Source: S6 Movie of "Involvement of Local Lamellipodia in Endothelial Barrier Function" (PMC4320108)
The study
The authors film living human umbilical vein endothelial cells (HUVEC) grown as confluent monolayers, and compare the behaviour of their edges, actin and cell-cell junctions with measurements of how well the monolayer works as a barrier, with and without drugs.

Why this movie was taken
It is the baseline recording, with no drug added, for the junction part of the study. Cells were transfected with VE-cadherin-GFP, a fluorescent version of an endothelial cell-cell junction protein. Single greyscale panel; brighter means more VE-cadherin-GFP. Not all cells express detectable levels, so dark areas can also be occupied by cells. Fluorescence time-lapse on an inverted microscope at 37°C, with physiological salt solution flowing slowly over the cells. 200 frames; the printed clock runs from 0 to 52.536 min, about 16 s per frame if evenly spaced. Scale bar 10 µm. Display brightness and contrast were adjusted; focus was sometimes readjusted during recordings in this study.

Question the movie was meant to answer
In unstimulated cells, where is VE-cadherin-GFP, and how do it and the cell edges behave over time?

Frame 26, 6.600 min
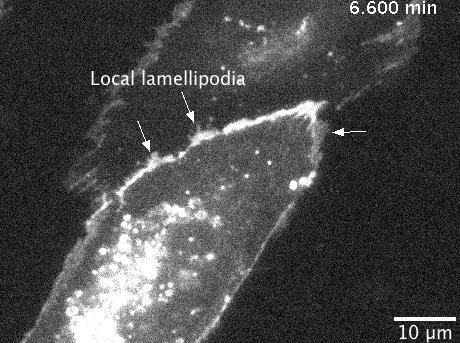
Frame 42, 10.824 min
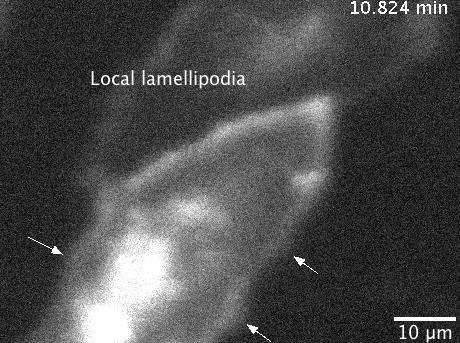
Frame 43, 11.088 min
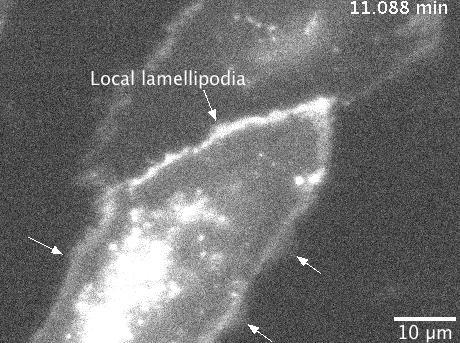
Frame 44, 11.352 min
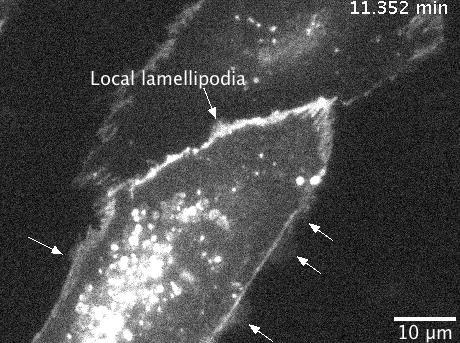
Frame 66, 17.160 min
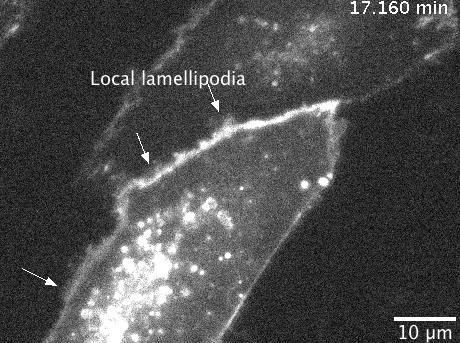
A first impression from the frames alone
One corner junction goes from bright line to broad band to notch to smooth line within about 40 minutes, with no drug. Seen: at the start a bright VE-cadherin-GFP line rounds the bend and runs down the flank. At 6-9 min it is replaced by a broad faint margin and an inward hook. A notch lies below the bend from about 12 min, fills at about 35-38 min, and a smoother line edges it by about 42 min. Inference: this looks like local junction disassembly and repair in an unstimulated cell, much slower than the minute-scale lamellipodia. The rest of the shared border stays continuous, so the weak point is confined to the corner. Alternative: the meeting point with the weak and dark neighbours slid, so this flank changed partner from tagged to untagged and lost signal without losing adhesion.

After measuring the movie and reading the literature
Cell corner pulls in, then spreads out again
In one undrugged blood-vessel cell, the edge beside one corner moved in by roughly 2-5 micrometres and out again within about 40 minutes, while a junction-protein line usually stayed at the edge, so a breakdown and repair of cell contact is not shown.

Two tests went against the finding as written. The cadherin line was not lost in the notch: at 20-27 minutes it stood at least 1.3 times above cytoplasm in 27 of 27 usable frames in each of seven flank sections. Nor did the dent simply fill: measured against the flank's own chord it was 0.5-0.7 µm deep at the start, about 2 µm at 15-20 minutes and still 2.6-2.7 µm after 42 minutes. The edge re-advanced, but so did the corner above it.

What remains is real geometry in one cell. Early on, a bright VE-cadherin-GFP line rounds the bend farthest from the tip. From about 4-5 minutes a dim wedge opens in it; the bright end retreats 3-4 µm along the border and is left as an internal hook while a broad dim margin lies outside. Sharp frames show this. Below, the edge moves in by 1.8-4.6 µm and back out by 3.1-6.2 µm in three of three notch cuts under four of four registrations. The mid-border line varies only 1.3-2.0 µm. Farther down, two of two cuts do not recover. A striated fan grows at 32-37 minutes ahead of a persistent line.

The cause is untested. The first reader's alternative, that the flank changed from a tagged to an untagged partner, looked attractive in averaged images, but the dim rim falls in proportion to the bright line, as blur would. Disassembly and repair lacks support on the flank; a short local break at the bend is possible. There is no membrane, actin or leak marker, and a dark neighbour could have pushed in. Confinement to this corner also fails: the tip line separates from the right-flank fragment near 32-34 minutes. Line brightening late in the film is unsafe because of bleaching and clipping.

The full sequence repeats in none of three other movies opened. S7, the same cell, shows one further fan, advancing 2.8 µm in about four minutes before thrombin; S8 is too short and S1 carries actin only.

The paper's Fig 4A uses this movie for a mid-border lamellipodium and its text calls most of the belt stable; three-cell gaps filled by lamellipodia are described after thrombin. Resting or migrating HUVEC already show spontaneous gaps closed by junction-associated lamellipodia and large plaques at cell poles, and double junctions are known in fish. This is a minor further example: one cell, one excursion.

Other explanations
A. Junction sliding, with change from tagged to untagged partner (about 20%). For: in averaged images the dim weak-cell-like signal seems to reach y 210 at 1-2 min and about y 183-195 later. Against: light 8-14 px outside the edge at y 200 falls 0.18 to 0.14x cytoplasm as the line itself falls 2.9 to 2.2, the proportion expected of blur; adjacent sections hardly change. A bright fragment also survives beyond the break.

B. Disassembly and repair of a weak corner junction (about 15%). For: dim wedge of about 3 µm in a bright line, later fan and line. Against: line kept in 27 of 27 notch frames; dent persists; not confined, since the tip, 1 of 1 other labelled corner examined, also shows its bright line ending short of the right-flank fragment at 32-34 min. No gap or permeability measure.

C. Focus, drift or display artefact (under 5% for movement). Four registrations and sharp frames argue against it; brightness trends are affected.

D. Unlabelled neighbour pushing in, compatible with all the above and not separable.

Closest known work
Nearest: PMC7815704 (opened, passages), review: low local VE-cadherin triggers junction-associated lamellipodia that form plaques and restore the line, closing spontaneous gaps too; interrupted cadherin and large plaques at cell poles. What is left as new: only the slow excursion of one baseline edge with a retained line, and a hook; no new mechanism.

PMC5738342 (opened, passages): HUVEC VE-cadherin-EGFP, large plaques at cell poles, small at lateral junctions; migrating or VEGF-treated cells.
PMC6119192 (opened, passages): zebrafish junction-based lamellipodia, new distal junction while the old persists, about every 6 min; there the old line is pulled forward.
PMC12454053 (opened, passages): gap and lamellipodium cycles after TNF-alpha.
PMC4320108 (source, opened): thrombin gap closure at a three-cell junction.
Abu Taha 2014 and Martinelli 2013 seen only as citations, not opened.

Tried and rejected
Partner sliding as lead explanation: withdrawn after the halo test. Claim that the notch filled completely: withdrawn after the chord test. Intensities from 0-40 px cuts: hook, weak cell and margin cross the same cut. Mid-border brightening 2.5 to 3.5x: dropped for clipping and falling cytoplasm. Bright-end threshold failed at 3-10 and 42 min, so the 4-10 min change rests on the ridge map and frames. Right-flank halo values are contaminated by printed arrows and missing late, and were not used. S1 corners viewed, not measured.

